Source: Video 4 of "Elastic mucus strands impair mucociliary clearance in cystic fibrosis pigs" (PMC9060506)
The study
The authors track insufflated microdisks by X-ray CT in spontaneously breathing newborn CF pigs, and image mucus on excised CF tracheas. They test aerosolized saline and TCEP, a reducing agent that acts on the disulfide bonds linking mucins.

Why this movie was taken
It is part of the ex vivo work. A newborn CF pig trachea is pinned out, submerged in buffered saline at 37 °C, and given methacholine (100 µM) to stimulate submucosal gland secretion; TCEP (1 mM) is added later. Fluorescent nanospheres label the mucus, including strands emerging from glands; they are red in reality but shown here as white. Single panel: panoramic confocal view of the airway surface, 4x objective with a moving stage, 8.5 x 14 mm. The rostral edge of the tissue is at the top. Printed labels give the condition: "CF Mech" (methacholine), then "CF TCEP". No clock or scale bar is visible in the frames supplied; the frame interval and total real time are not known here.

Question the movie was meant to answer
Does adding TCEP change the mucus on the CF airway surface, and if so, how and where?

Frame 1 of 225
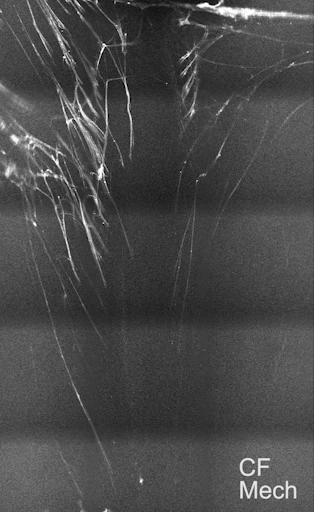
This is the surface of a newborn CF pig trachea, where submucosal glands supply mucus and ciliated cells clear it toward the larynx, at the rostral end. Gland mucous cells package mainly MUC5B, a mucin joined end to end by disulfide bonds. Methacholine acts on muscarinic receptors to trigger its release, and the mucin leaves the ducts as strands. In normal airways, CFTR-dependent chloride, bicarbonate and liquid secretion helps strands form properly and break free, whereas other work in CF pigs shows that they often stay tethered to the ducts. Submersion removes the air-liquid surface, so poor clearance here cannot be blamed simply on a dried-out surface. TCEP will test whether disulfide bonds hold this mucus together.

Under methacholine, the nanospheres outline abundant mucus, with long strands, some spanning millimetres, running obliquely along the airway. Strands on the two sides spread apart rostrally, and many end abruptly at their caudal tips, as expected if cilia pull them from duct anchors, though one still frame cannot prove tethering or motion. Strands merge into tangles along one side, and a thick cord lies across the rostral edge, probably mucus that has been carried there and collected. The caudal half carries only a few thin strands.

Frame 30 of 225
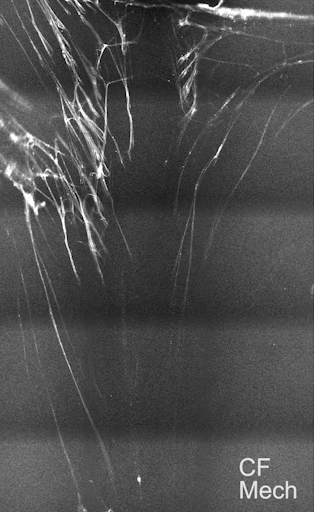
CF mucus is being carried and held at the same time, which strengthens the case for tethering. Small mucus clumps ride rostrally along the long strands on the tangled side. By this frame several have piled up at the tangle's caudal edge as a bright knot, joined to long strands that now look thicker, and labelled mucus on that side covers about a third more area than at the start. Cilia probably supply the pull, since the clumps move toward the larynx, though no cilia are resolved and bath flow could contribute.

Most strands in the dense bundle nevertheless keep their caudal tips in place, as expected if mucin remains anchored in gland ducts. On the opposite side, a folded, hooked stretch of strand has been drawn out into a continuous line, although the strand still bends where two caudal threads meet, so any tension between a rostral pull and a caudal hold is only partly taken up. The rostral cord also stays put. Transport therefore still works under methacholine, but arriving mucus is caught on mucus already there and adds to it. Adhesion or entanglement could explain that capture; its dependence on disulfides is still untested.

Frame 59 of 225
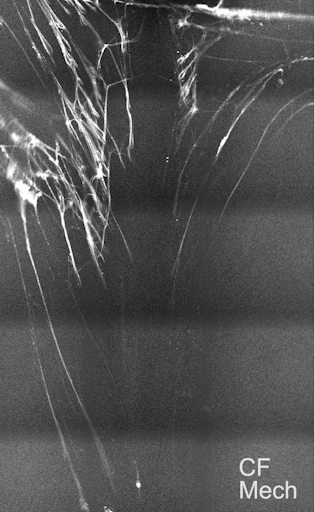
Strands can let go under methacholine, but the freed mucus is often not cleared. On the less tangled side, the bent strand loses one of its two caudal threads. Its slack length folds up and draws rostrally, then gathers into a dense, tapered tail that keeps creeping rostrally, about 0.4 mm over the last two image steps, while the neighbouring thread keeps its hold. That fits detachment or breakage followed by ciliary pull, with a second anchor or adhesion probably slowing the freed piece. Each recorded image is held for about five frames, so apparent pauses and jumps do not give true speeds. A more lateral strand's visible end also retreats rostrally, through slipping or loss of label.

On the tangled side, a drifting mucus piece snags on the caudal tips of the dense bundle. Its free end swings rostrally and straightens against neighbouring strands, so anchored mucus acts as a net. More clumps reach the bright knot, which enlarges. Release and recapture thus coexist before TCEP, so later detachment alone would not prove disulfide reduction.

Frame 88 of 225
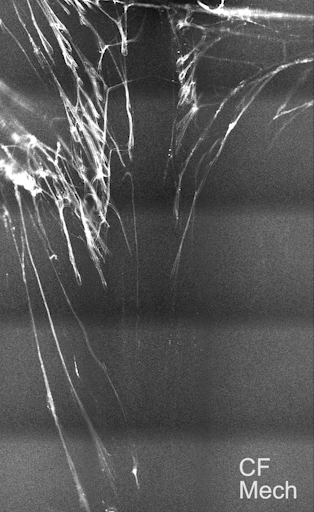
Glands or anchored mucus are still supplying strands to the CF surface under methacholine, while strands already there continue to yield one at a time. Labelled mucus on the tangled side now covers about twice its starting area, so capture is outpacing release, although growing nanosphere labelling could contribute. Near the midline, a faint strand lengthens rostrally as its caudal part remains, and its free end is now hooked beside the dense bundle. Mucin being drawn from a duct would explain this, though unfolding slack or increasing labelling of an existing strand could too. Another fine strand on the tangled side also becomes distinct.

On the opposite side, the lateral strand becomes visible again farther caudally, close to its earlier tip, so its retreat was probably patchy labelling more than slipping. Between one recorded image and the next it then loses its caudal hold and becomes a short, kinked remnant. That fits failure of a stretched, elastic mucin network, but the speed of recoil is not resolved. The tapered tail creeps only about 0.5 mm rostrally over the whole interval, slower per image than before, as it links with neighbouring strands. Most bundle tips remain fixed and the knot persists, so piecemeal release has not cleared the airway.

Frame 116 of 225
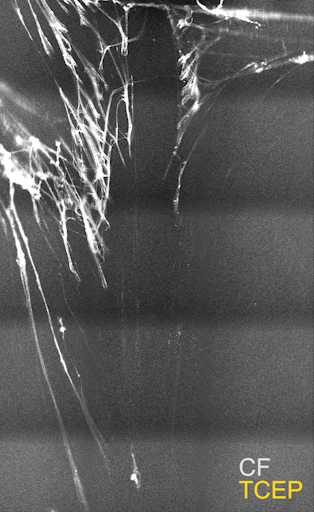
TCEP has now reached the bath, labelled from frame 106, and within two more recorded images two long strands on the less tangled side give way. The longer one fades and loses its caudal hold. The other parts along its length: its rostral portion draws into a compact cord toward the lateral edge, while its caudal stub stays fixed and ends up joined to the midline tangle. Labelled mucus on this side had kept increasing under methacholine and now falls by about a quarter. Failure within a strand, not only at its anchor, is what cutting mucin disulfides could produce under continuing pull.

The timing is only suggestive. Before TCEP, the hooked midline strand and its neighbour had already vanished, and the lateral remnant had mostly moved out of view; adding solution may also have disturbed the bath. That midline strand's loss weakens the earlier idea of sustained duct supply.

On the tangled side, a clump that had already begun riding rostrally along the lateral long strand moves toward the knot, its step per image rising from about 0.6 to 1.1 mm after TCEP, but it is still more than a millimetre short. The dense bundle's tips and the knot still hold, so any reduction has not yet loosened the bulky mucus, perhaps because it has more crosslinks or is penetrated slowly.

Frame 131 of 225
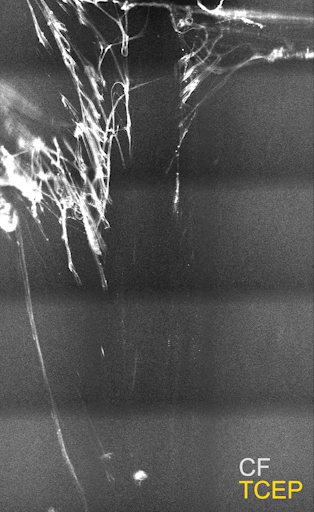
TCEP-exposed mucus is now failing along long strands that had held on the tangled side, and the cilia are probably gathering up what comes free. One of the two long strands feeding the knot loses its bright length, which first folds into a hairpin and then lies as a rounded mass beside the knot, probably with the clump that had been riding in. A faint thread and small hooked remnant stay near its old caudal end, so it probably broke or was stripped rather than leaving its anchor whole. Its neighbour, thinned near the knot, still holds. The scan layout changes just before the last image, so an unrecorded pause may hide intermediate steps.

The dense bundle also begins to change: a strand along its lateral margin gives way and collapses into a clump. Across the midline, the tangle loosens into separate arcs as mucus gathers in the lateral cord.

Disulfide reduction could weaken the network this way, although strands also released under methacholine alone. The bundle's caudal tips and the rostral cord persist, so the mucus is yielding piecemeal, without wholesale dissolution or clearance.

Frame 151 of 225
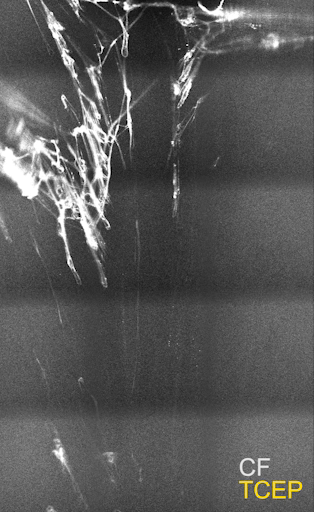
The last long strand feeding the knot now fails, so TCEP-exposed mucus is losing the lines that held it between its caudal hold and the knot. The rounded mass beside the knot first distorts along that strand, as if under load. By the next recorded image the strand has given way, leaving a clumped caudal stub and faint threads, and the mass then leaves past the lateral edge. Breakage along the strand again fits disulfide cutting in a loaded mucin network, with the anchored end surviving.

Nearer the midline, a caudal clump that had barely moved appears stretched out rostrally in one image, then is gone from its site, leaving fine threads; movement during the stage scan may exaggerate its length. Its destination is unclear. On the less tangled side, the arcs linking strands to the lateral cord are lost, and the cord becomes fainter and more diffuse, partly perhaps by lifting out of focus.

The bundle's caudal tips, the rest of the knot and the rostral cord persist. TCEP is therefore probably freeing mucus from thin links first, though similar releases under methacholine keep that provisional.

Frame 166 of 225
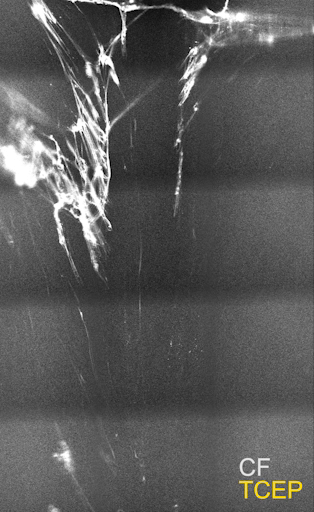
TCEP-exposed mucus is now failing in the cross-links of the tangle, and the cilia are probably drawing the freed material rostrally. The long strand on the bundle's midline side first holds while the links joining it to the bundle bend and rearrange. By the last recorded image it has given up its caudal length and gathered into a tapered clump caught farther rostrally on the bundle, leaving faint threads. Along the bundle's lateral flank, clumpy mucus and a hooked strand disappear from their sites, leaving fine, straight threads, while mucus collects near the rostral edge. Losing side links before main cables fits disulfide reduction under load, although simple disentangling could look similar.

Of the bundle's long caudal holds, the lateral one thins to less than half its earlier contrast, as its bright mucus draws up toward the bundle, perhaps the first weakening near an anchor; its midline neighbour does not fade, and bright mucus has slid along it. The knot turns rounder and hazier, through swelling or lifting out of focus. The rostral cord and the opposite strand's caudal tip hold, so clearance remains incomplete.

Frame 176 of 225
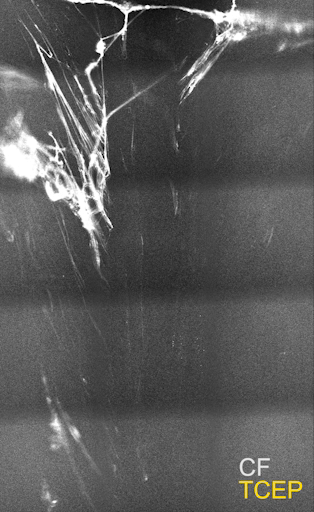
TCEP-exposed mucus now loses long-standing caudal holds on both sides of the airway. On the less tangled side, the last long strand first thins and straightens into a fine line running toward the rostral cord, then its continuous length disappears. Faint threads remain near its old caudal end, while a compact tail stays joined to the cord. Thinning before failure fits a mucin network yielding under ciliary pull as disulfides are cut, although simple overstretching could look similar.

On the tangled side, the bundle's lateral caudal extension, in place since the start, is lost as a cable. Its rostral part folds into a loop at the bundle's base and only fine threads run down toward its old tip, so the strand probably failed short of its anchor. A clump slides rostrally along the bundle, whose strands become straighter and more separate, as if links between them were being lost while they still carry load. The other caudal tips and the knot persist. The rostral cord thickens as the lateral mucus merges with it, so freed mucus is probably collecting there more than leaving.

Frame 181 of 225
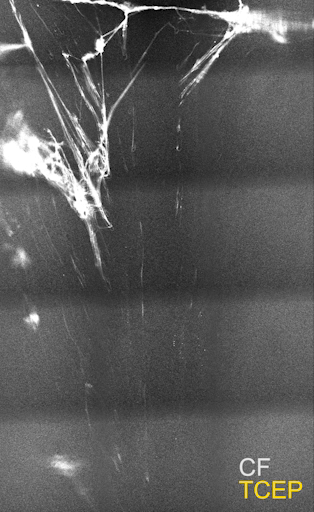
TCEP-exposed mucus is now rearranging under load more than letting go. The bundle's lateral strands draw together into a straighter cord running to the rostral edge. A mucus mass that had been drifting at the lateral edge now joins this cord and probably adds to its pull.

At the bundle's base, the looped strand is lost as a separate loop and the mucus there stretches into an open lattice toward the knot. The midline side branch swings rostrally and stays linked to the rostral mucus by fine threads. Partial disulfide reduction could let such links yield while the main cables hold, but ciliary pull on a loose tangle could do the same.

Hazy caudal clumps change position, and others now lie farther rostrally along the lateral edge, consistent with continuing transport, though I cannot match individual clumps. The lateral caudal hold is down to a few threads, while the bundle's two other caudal tips and the knot persist. The rostral cord brightens and thickens further, as expected if transported mucus is gathering at the tissue edge.

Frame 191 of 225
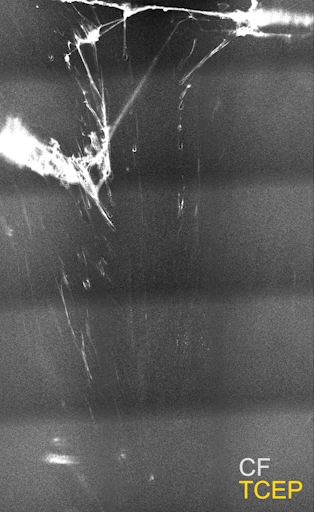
TCEP-exposed mucus now loses main cables and a second of the bundle's long-lasting caudal holds. The lateral cord, which had just drawn straight, goes first. Its bright length and the mass that joined it disappear, leaving a faint thread that is later lost, while curled strands gather at the bundle's base, as if elastic mucin recoiled. The cord was therefore loaded but close to failure.

The bundle's longest caudal extension then thins into separate fine strands and is lost, leaving small fragments. Released from that hold, the knot's caudal end swings rostrally and its lattice compacts. Thinning before failure under ciliary pull fits progressive disulfide cutting, although extra load from the lost cord could also have broken it. Near the old tip of the lateral hold that failed earlier, a compact looped remnant is now visible, as expected if anchored mucin outlasts its strand or is being renewed.

The caudal tip on the midline side still holds. Across the midline, strands hanging from the rostral cord thin to a few, with looped remnants. The rostral cord persists, and a fine caudal strand becomes clearer, perhaps newly drawn or better labelled mucus.

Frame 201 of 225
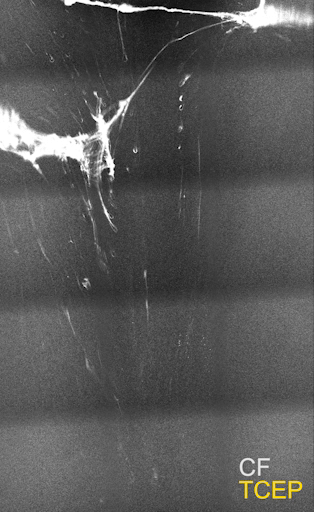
TCEP-exposed mucus now loses the dense bundle's main rostral cables, and the load probably shifts to the midline side branch. The lateral cables fail first, leaving curled free ends near the bundle's base, while the mass they held moves to the rostral edge and then out of view. The remaining rostral cables then disappear, leaving short stubs. The side branch, diffuse until then, becomes a thin, sharp line from the base across the midline to the thick part of the rostral cord, with a compact wedge of mucus at its root; tightening or a return to focus could explain that.

With those cables gone, the base opens into a mesh, whose combed look may partly come from movement during the scan, and the knot's inner end shifts rostrally. The persistent caudal tip keeps its place, but its link to the base thins and bends. Sequential failure fits disulfide cutting in a shared, loaded network, though one break could overload the next.

A thin strand reappears along the path of the bundle's lost longest extension, so some mucin may still be drawn from that site. The hazy caudal clump leaves, as expected if freed mucus is carried off. Across the midline, the strands hanging from the rostral cord are mostly lost, leaving looped remnants. A fine caudal strand on the tangled side becomes fragments, while another near the midline brightens.

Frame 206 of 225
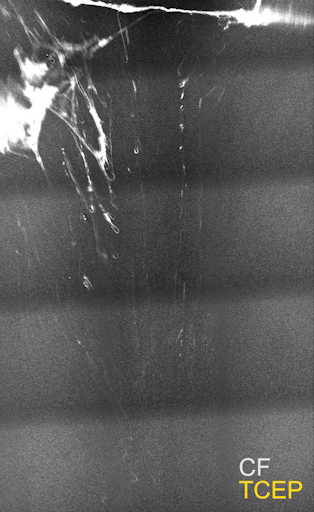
TCEP-exposed mucus now gives way at the base of the dense bundle: the bulk pulls away while anchored ends stay behind. All of this falls between one recorded image and the next, so its speed is unknown. The thick bridge from the knot to the base is gone, and the bright mass has shifted rostrally and toward the lateral edge. Behind it the compact mesh has opened into separate strands, some still stretched to the mass, as expected if cross-links failed under ciliary pull.

Several strands keep looped caudal tips, and the long-persistent tip is now a short stub with its link to the base lost. Failure between mass and anchors, rather than at the anchors, fits disulfide cutting, though overload from the lost cables could do the same.

The side branch has lost its sharp line across the midline to the thick part of the rostral cord; a fainter, hazy link now runs from the displaced mass to the cord much nearer the tangled side. The brightened midline strand and the fine caudal strands are mostly gone, but the rostral cord and the row of beaded remnants across the midline persist.

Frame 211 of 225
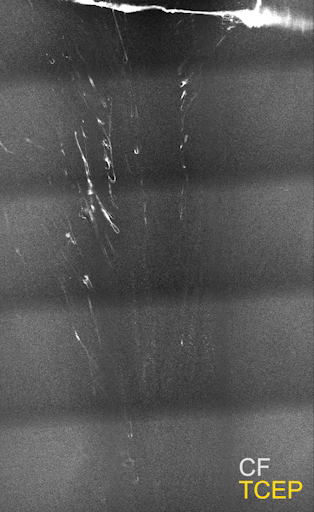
TCEP-exposed mucus has now lost its last bulky aggregate from the tangled side, so release that began piecemeal reaches bulk clearance of most of the visible surface. The bright mass, the strands stretched to it and the side branch toward the rostral cord are all gone, and labelled mucus on that side covers only about a tenth of its peak area. Because the mass had already shifted rostrally and toward the lateral edge, it was probably carried out of view rather than dissolved, though its exit falls between two recorded images.

Several looped caudal tips stay where they were, now as short, separate remnants. The thick strand above one loop has become clumps and a fine line, while its neighbour keeps a straight length with a free rostral end, probably combed by ciliary flow. Failure between load and anchor again fits disulfide cutting, with mucin still held at, presumably, gland ducts.

Fine caudal strands sharpen, so some supply or relabelling may continue. The rostral cord persists, perhaps caught at the tissue edge where ciliary transport ends.

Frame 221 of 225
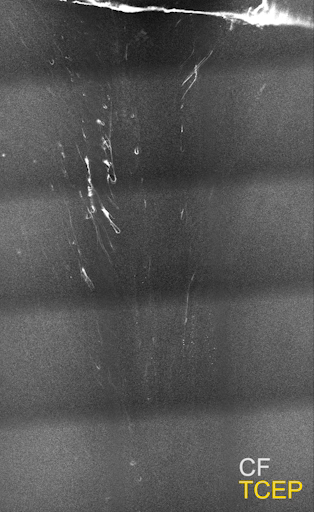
TCEP-exposed mucus continues to shed what remains, while the looped caudal tips stay fixed, so the remaining mucus is mostly short anchored ends. The most lateral of the bright strands loses its rostral length and becomes a short, clumped cord. The loop caudal to it also keeps its place as its rostral link fades and thins.

Fine strands still appear, but they no longer build a tangle. Long caudal strands on the lateral side become visible partway through and are gone by the end, as expected if mucus is now carried off rather than captured. Across the midline, the most rostral beads give way to a thin forked strand leading toward the rostral cord, probably remnants combed out by ciliary pull. Farther caudally, a new line extends rostrally from a cluster of bright specks, possibly fresh gland mucus.

Anchors outlasting their loads fits disulfide cutting along strands, although without a time-matched methacholine-only trachea, continued spontaneous release cannot be excluded. The rostral cord persists.

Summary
In this newborn CF trachea, mucus is pulled rostrally, probably by cilia, while its caudal ends are held, presumably at gland ducts. Times are frame numbers because real time is unknown; each recorded image is held for about five frames, so speeds of breakage are not resolved.

Under methacholine (frames 1–105), strands and clumps move rostrally but catch on mucus already held, building a knot beside a dense bundle. Some strands let go before TCEP, yet labelled mucus on the tangled side roughly doubles in area.

After TCEP is added (labelled from frame 106), long strands fail first, often along their length (111–151). Links within the tangle then yield and one long caudal hold of the bundle is lost (166–176), followed by main cables and a second hold (186–201). The bulk separates from its anchored ends by 206 and is gone from view by 211, probably carried off rostrally and laterally. Meanwhile the rostral cord thickens, mainly by 181, as mucus gathers there.

By frame 221, short, often looped remnants, fine strands and the rostral cord remain. This sequence fits disulfide cutting in a loaded mucin network: the links weaken, the pull continues and freed mucus leaves.

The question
Yes for the change; only partly for its cause. Labelled mucus increased on both sides under methacholine. After TCEP it fell, at once on the less tangled side and after about frame 121 on the tangled side, reaching about a tenth of its peak by 211. Change begins in long strands, reaches the bundle and knot last, and leaves caudal tips and the rostral cord. Breakage and removal of pieces, more than dissolution in place, account for most of the visible loss.

The cause is less certain. Strands also released under methacholine alone (36–56, 86), and the movie has no time-matched control without TCEP. The scan layout changes at 131, so an unrecorded pause is possible. The movie shows neither disulfides nor cilia, and one trachea cannot establish how general the effect is.

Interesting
1. Caudal ends outlast the strands they held (206–221), many as closed loops, and a looped remnant appears near one hold's old tip after its strand fails (186). Mucin inside ducts may be shielded from TCEP, freshly secreted, or draped around an anchor. Surface anchoring is also possible: in normal piglets, bundles appear to be held at several points, perhaps by goblet-cell MUC5AC [PMC5596833]. Persistence is clear; the cause is a guess. Image duct openings and MUC5B at high magnification, with labelled thiols to map reduction.

2. Large mucus masses may fail as load-sharing networks: cables thin or straighten, are lost by a later image, and neighbouring mucus then shifts (181–206). One break could therefore trigger others, so clearance need not track reduction smoothly. I am moderately confident. Image faster, measure strand tension, cut single cables by laser, or stop cilia during TCEP.

3. The rostral cord not only survives TCEP but thickens as other mucus is lost (166–181). It may be denser, differently crosslinked (for example, by DNA), or simply fed by freed mucus caught at the cut edge, where pull ends. Growth is clear, and edge trapping seems likeliest. Stain it for MUC5AC, MUC5B and DNA, and repeat in longer tracheas.

